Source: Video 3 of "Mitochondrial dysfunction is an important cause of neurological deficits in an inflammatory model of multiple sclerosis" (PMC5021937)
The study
The authors use confocal microscopy in living, anaesthetised mice to examine mitochondria in spinal cord axons during experimental autoimmune encephalomyelitis (EAE), an inflammatory model of multiple sclerosis, induced by immunisation with MOG 35-55 peptide. Naïve and adjuvant-only mice are the controls.

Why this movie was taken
It appears to belong to the time-lapse recordings of mitochondrial trafficking in dorsal column axons. The file has no descriptive caption; it is probably from a mouse with EAE on the first day of neurological deficits, but the disease stage is unsure. The mice are adult females carrying Thy1-CFP/COX8A, which puts CFP (cyan) in the mitochondria of about 40-60% of axons and not in glia. Red is TMRM, a dye applied to the exposed cord that accumulates in mitochondria according to their membrane potential (brighter when polarised). Single panel, 116 frames; no clock or scale bar is visible, and frame interval and scale are not known for this file.

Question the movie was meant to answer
Do axonal mitochondria move along the axons, how many and in which directions, and how do movement, shape and TMRM signal relate?

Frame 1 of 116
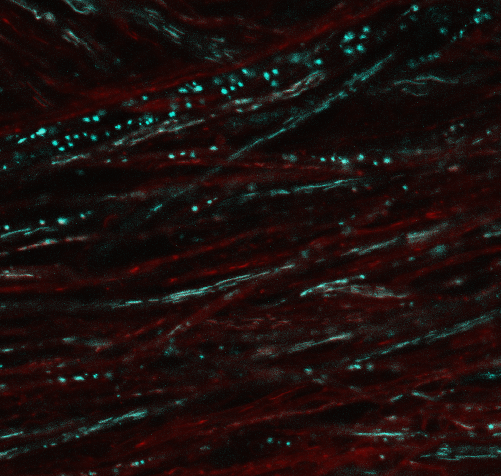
These are dorsal column axons in the living spinal cord, long cables that depend on mitochondria spread along their length to make the ATP that powers ion pumping and transport. In healthy axons most mitochondria are slender and stationary, while a minority ride microtubules, carried by kinesin away from the cell body and by dynein back toward it. Their respiratory chain holds a membrane potential, which draws in TMRM. The recording will test whether mitochondria here still travel, and whether travel goes with shape and potential.

At the start, the axons are in strikingly different states. Several hold long, thin CFP-labelled mitochondria lying along the axon, and in some of these TMRM overlaps the CFP, so they are polarised. A wide axon in the upper part of the field instead holds many separate, rounded mitochondria with strong CFP and very little TMRM. That suggests fragmentation or swelling with lost potential, as inflammatory injury in EAE could cause. Shape and potential are not strictly tied, though. The rounded mitochondria of the beaded row beneath the oblique axon, and those near the left edge, hold clear TMRM, while some elongated ones show little. In inflamed peripheral nerve, too, some short, round mitochondria keep their potential while others have lost it (PMC6160719). TMRM without CFP probably marks non-expressing axons or glia. One frame cannot reveal movement, or which way the cell bodies lie.

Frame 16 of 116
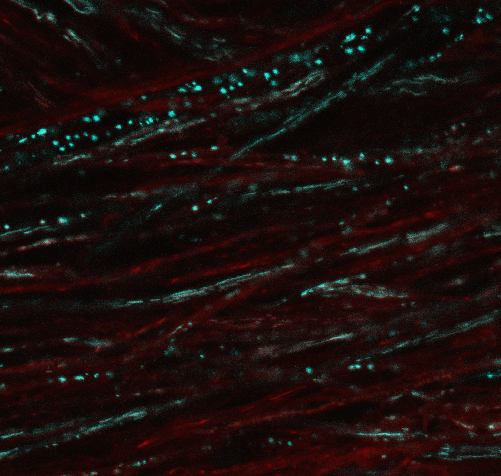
A few mitochondria do travel, while nearly all the rest sit still as if docked. In the axon that descends toward the wide axon from above, a small mitochondrion carrying both CFP and TMRM sets off by about frame 8 and advances a few pixels per frame. From about frame 10 another slides along the long mitochondria in line with the central bundle. Both head toward the end of the field where the wide and oblique axons converge, and both hold TMRM as they go, as expected if the motors carry working mitochondria. A third, less certain run passes the tapering end of the central bundle in the first few frames. The rounded mitochondria in the wide axon and the beaded row show no such run and keep their order and spacing. The fading along the oblique axon fits a changing focal plane.

One small rounded mitochondrion, just beyond the long mitochondria beneath the beaded row, loses nearly all its TMRM between about frames 5 and 9. Its CFP, shape and position do not change and a TMRM-bright neighbour close by is unaffected, so focus or bleaching cannot easily explain it. This is probably the sudden collapse of a single mitochondrion's potential, as when its inner membrane becomes leaky. The wide axon's rounded mitochondria gain no TMRM, so their low potential is probably sustained rather than a brief flicker.

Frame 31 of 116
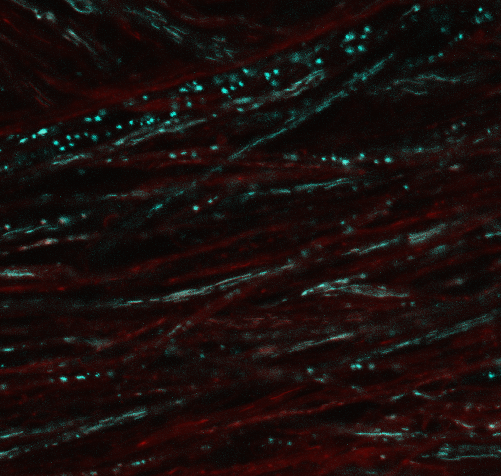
The two small TMRM-bearing mitochondria that were under way finish their runs early in this interval, by about frame 22, after each has covered roughly a tenth of the field's width. Then, at about frames 23 to 28, a compact CFP-bright mitochondrion moves a short way in the opposite direction along the long mitochondria in line with the central bundle, and pauses there. Both directions of transport are therefore probably working, in axons that hold long mitochondria. The rounded ones in the wide axon and the beaded row keep their order and spacing. The oblique axon's mitochondria can now be followed further along a faint path already present, which is a focal shift rather than growth or delivery.

The long mitochondria beside the wide axon are losing TMRM: their local signal falls to about 60% of its starting level while their CFP stays the same, so they have not left focus. The long central bundle and the stretch in line with it keep almost all of theirs, and CFP-negative axons retain about 80% on average. Dye loss or bleaching should affect neighbours alike, so this axon has probably begun to depolarise on its own, although patchy dye access cannot be excluded. Its mitochondria stay long, so a loss of potential need not bring immediate fragmentation.

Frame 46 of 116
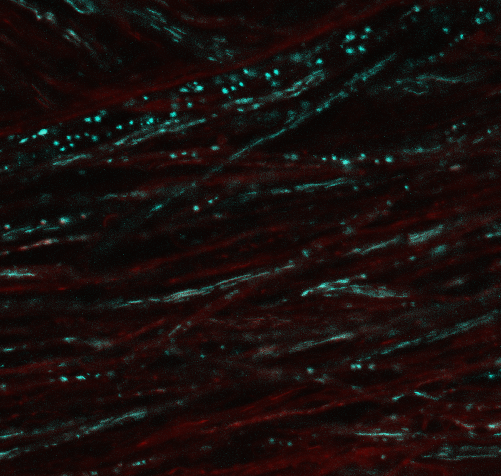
Transport recurs in the same axon: at about frames 37 to 43 another small mitochondrion with TMRM passes along the axon that descends toward the wide axon, in the same direction as the earlier run there. A weaker, probable run follows the tapering end of the central bundle at about frames 34 to 43. Repeated use of one axon suggests that its microtubule tracks and motors still work. The rounded mitochondria in the wide axon, the beaded row and the isolated small group below it stay parked. Out-of-focus rounded profiles sharpen beside the oblique axon, but they come gradually into focus and show no run along the axon.

Potential is being lost axon by axon. TMRM in the long mitochondria beside the wide axon is now about half its starting level, and so is that of the axon carrying the repeated runs, while CFP in both is unchanged. The central bundle keeps about 85%, and CFP-negative axons about 73% on average. A shared decline from dye loss or bleaching is therefore likely, with a further, probably real depolarisation in particular axons. The axon that is losing TMRM still carries a TMRM-positive traveller, so transport has not stopped with the first fall in potential.

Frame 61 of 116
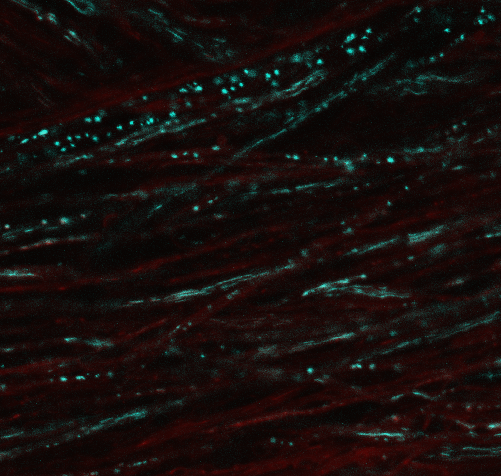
Axonal transport is quiet for most of this interval. Only near its end, at about frames 58 to 61, does a small mitochondrion with TMRM set off along the axon with wavy mitochondria that lies beside the far part of the oblique axon, again toward the end where the wide and oblique axons converge. In the wide axon even neighbouring rounded mitochondria within a cluster keep their relative positions. They are therefore not drifting freely in a fluid, broken-down axoplasm, and are probably held by cytoskeleton or docking proteins, or confined by crowding. Active anchoring and failed motor drive would look alike here.

The axon descending toward the wide axon now holds only about a fifth of its starting TMRM while its CFP is nearly unchanged; CFP-negative axons keep about 63% on average. This goes well beyond the shared fading and is best read as depolarisation of that axon, though uneven dye loss remains possible. Its mitochondria and those beside the wide axon remain long, with no visible fission or rounding, so shape does not follow potential at this pace. A thin axon beneath the central bundle looks more beaded, but its dots sharpen in place and flicker with focus, so this is not evidence of fragmentation.

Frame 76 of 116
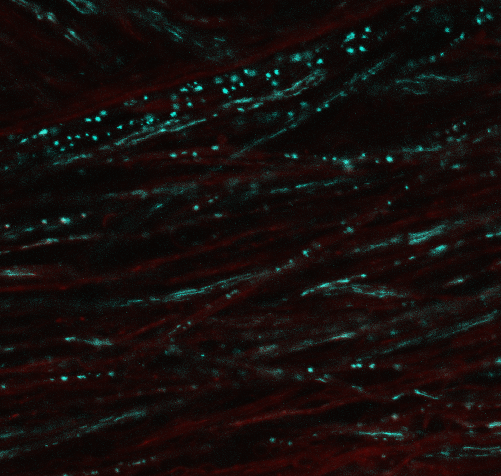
Mitochondria now run in both directions. The one that set off in the wavy axon continues until about frame 67, and at about frames 62 to 70 another small mitochondrion with TMRM travels the opposite way along the long mitochondria in line with the central bundle, several pixels per frame. Which run is kinesin-driven and which dynein-driven cannot be told without knowing where the cell bodies lie. The beaded row and the wide axon's clusters keep their order and spacing, which strengthens the case for docking or confinement over slow drift.

The central bundle, which had kept pace with its neighbours, drops steeply, from about 68% to 32% of its starting TMRM. Its CFP slips only modestly, so focus explains part of the fall but not all. The wavy axon falls from about half to a third, with CFP nearly steady. Axons are therefore probably depolarising at different times rather than together, and the travellers still hold TMRM.

Beads now stand out where the central bundle tapers off, which could suggest that its mitochondria are dividing. They line up instead with a thin axon crossing the bundle at an angle, and they sharpen in place as the focal plane shifts, so these are probably already rounded mitochondria in a separate axon.

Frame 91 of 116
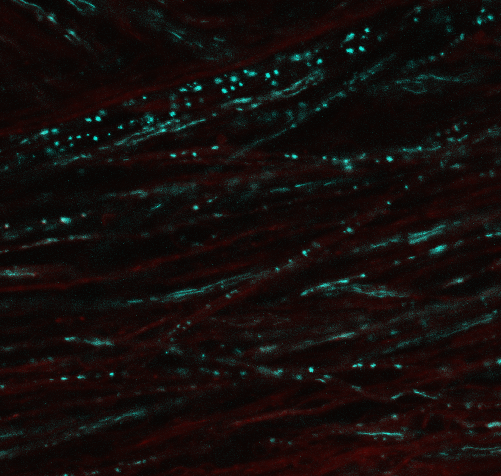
The axonal mitochondria are almost all stationary through this interval, and the beaded row beneath the oblique axon shows this best: its close pairs and single beads keep their spacing, with no mitochondrion slipping past another. A brighter patch in the wavy axon at about frames 80 to 87 creeps only a short way, and no clear long run appears until a small mitochondrion emerges there at about frame 90. Both the rounded mitochondria in the wide axon and the long ones in the central bundle stay where they were, so most mitochondria of either shape are parked.

The wavy axon loses more TMRM, to under a fifth of its starting level, and the long mitochondria in line with the central bundle fall to about 30% although their CFP is as bright as ever. CFP-negative axons keep nearly half on average, so these two axons have probably depolarised beyond the shared fading. In the rounded mitochondria near the left edge, by contrast, TMRM declines in step with CFP, so they are probably slipping out of focus rather than losing potential.

Several rounded mitochondria become clearer late in this interval in a thin axon below the central bundle. They emerge together at spaced positions along a faint existing row, which fits a focal shift better than arrival or fission.

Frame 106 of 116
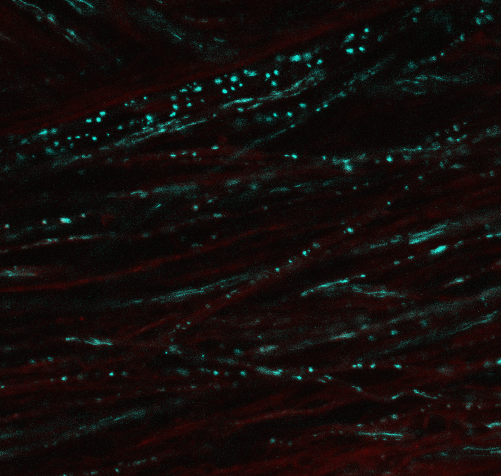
A mitochondrion makes one of the clearest runs of the recording: at about frames 91 to 98 a compact one travels through the wavy axon, away from the end where the wide and oblique axons converge, covering several pixels per frame and slipping past the stationary mitochondria there. It carries TMRM although its resting neighbours now show little. That fits selective movement of a polarised mitochondrion, and it shows that the tracks in this axon remain passable. The axon also carried a run the other way earlier, so it supports both directions. The beaded row and the wide axon's rounded clusters again keep their order and spacing.

The rounded mitochondria between the wide and oblique axons go from broad, hazy discs to compact, bright ones. They have probably not contracted or condensed: thin mitochondria below the beaded row blur at the same time, as a focal shift would cause. Their earlier breadth was therefore at least partly defocus, and should not be read as swelling. Some beads in the thin lower-left axon dim in place without travelling, probably for the same reason.

The elongated mitochondrion near the left edge and a rounded one above it keep faint TMRM overlap, so some potential probably remains in both shapes.

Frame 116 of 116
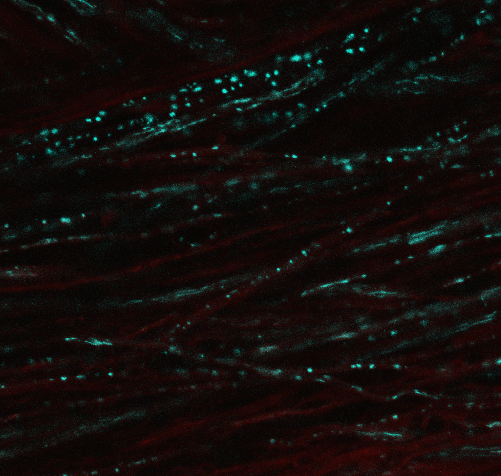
The axonal mitochondria end mostly parked. In these last frames no long run appears, and only a small mitochondrion in the wavy axon may creep a short way. The rounded mitochondria between the wide and oblique axons turn hazy, partly sharpen, then blur again without travelling. Such rapid reversal is not swelling and recovery, but small depth shifts, probably from breathing or pulse.

Over the recording, a handful of small mitochondria ran in both directions, all in axons holding long mitochondria, and the clearest ones carried TMRM. The wide axon's TMRM-poor rounded mitochondria never moved, and neither did most long, polarised ones, so potential may be needed for movement but is not enough. No clear fission, fusion or rounding occurred. Several axons lost TMRM at different times while their CFP stayed, which suggests depolarisation axon by axon on top of a shared fading of the dye; illumination could have added to it. Transport is therefore sparse rather than abolished. The naïve recording of the same study shows many more runs, as would fit impaired transport in inflamed axons, but this file's frame interval and scale are unknown, so no rate can be compared.

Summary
Dorsal column axons depend on mitochondria along their length for ATP; CFP marks these mitochondria in expressing axons, and TMRM reports their membrane potential. At frame 1 neighbouring axons already differed. A wide axon held many separate, rounded mitochondria with strong CFP and very little TMRM, while the axon beside it held long mitochondria that partly overlapped TMRM, and the rounded mitochondria of a beaded row held TMRM too. From frame 1 to 116 nearly all mitochondria kept their order and spacing, which suggests docking or confinement. A few small mitochondria, the clearest of them with TMRM, travelled past stationary ones in axons with long mitochondria. No mitochondrion clearly divided, fused or rounded up.

TMRM weakened everywhere, partly through dye loss or bleaching, but not in step. It fell first in the long mitochondria beside the wide axon (about frames 15 to 40), then further in an axon descending from above (to about a fifth by frame 61), and later in the central bundle and the wavy axon (frames 61 to 91). CFP was nearly steady in most of these, so several axons probably depolarised separately. Beaded mitochondria that emerged in thin axons late probably reflect a slow change in focal depth.

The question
Yes, some axonal mitochondria move, but few. About six clear runs were seen, with a few less certain ones. Toward the end where the wide and oblique axons converge: two at about frames 8 to 22, one at 37 to 43 and one at 58 to 67. The opposite way: one at 62 to 70 and one at 91 to 98, plus a short shift at 23 to 28. Anterograde and retrograde cannot be assigned, because the cell bodies' direction is unknown, and faint or fast movers may be missed. The movers were small; the six clear ones held TMRM and ran in axons with long mitochondria. The wide axon's rounded, TMRM-poor mitochondria never ran, but most long, polarised ones were still too, so potential does not by itself predict movement. The study's naïve recording shows many more runs, which fits reduced transport here. In inflamed peripheral nerve fewer mitochondria move, at unchanged speed (PMC6160719). A rate needs this file's frame interval and scale.

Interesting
First, potential is lost axon by axon, at different times, without visible change of shape (frames 15 to 91). This could mean each axon reaches its own energy limit, rather than all responding to one diffuse signal. Confidence is moderate, since dye access and illumination could differ; a ratiometric potential sensor with staining for myelin and nearby immune cells would test it.

Second, the wide axon's rounded mitochondria keep bright CFP despite little TMRM. Import into the matrix normally needs membrane potential, so they were probably polarised when they imported the protein, and still hold it. Confidence is low to moderate, since dye access may differ; adding an uncoupler and photobleaching CFP to follow new import would test this.

Third, one small rounded mitochondrion beneath the beaded row lost nearly all its TMRM within about four frames (5 to 9), and did not visibly recover, while its CFP, shape and place stayed the same. This may be a permeability transition in a single mitochondrion. Confidence is moderate for the loss and low for the cause; blocking cyclophilin D and imaging calcium would test it.

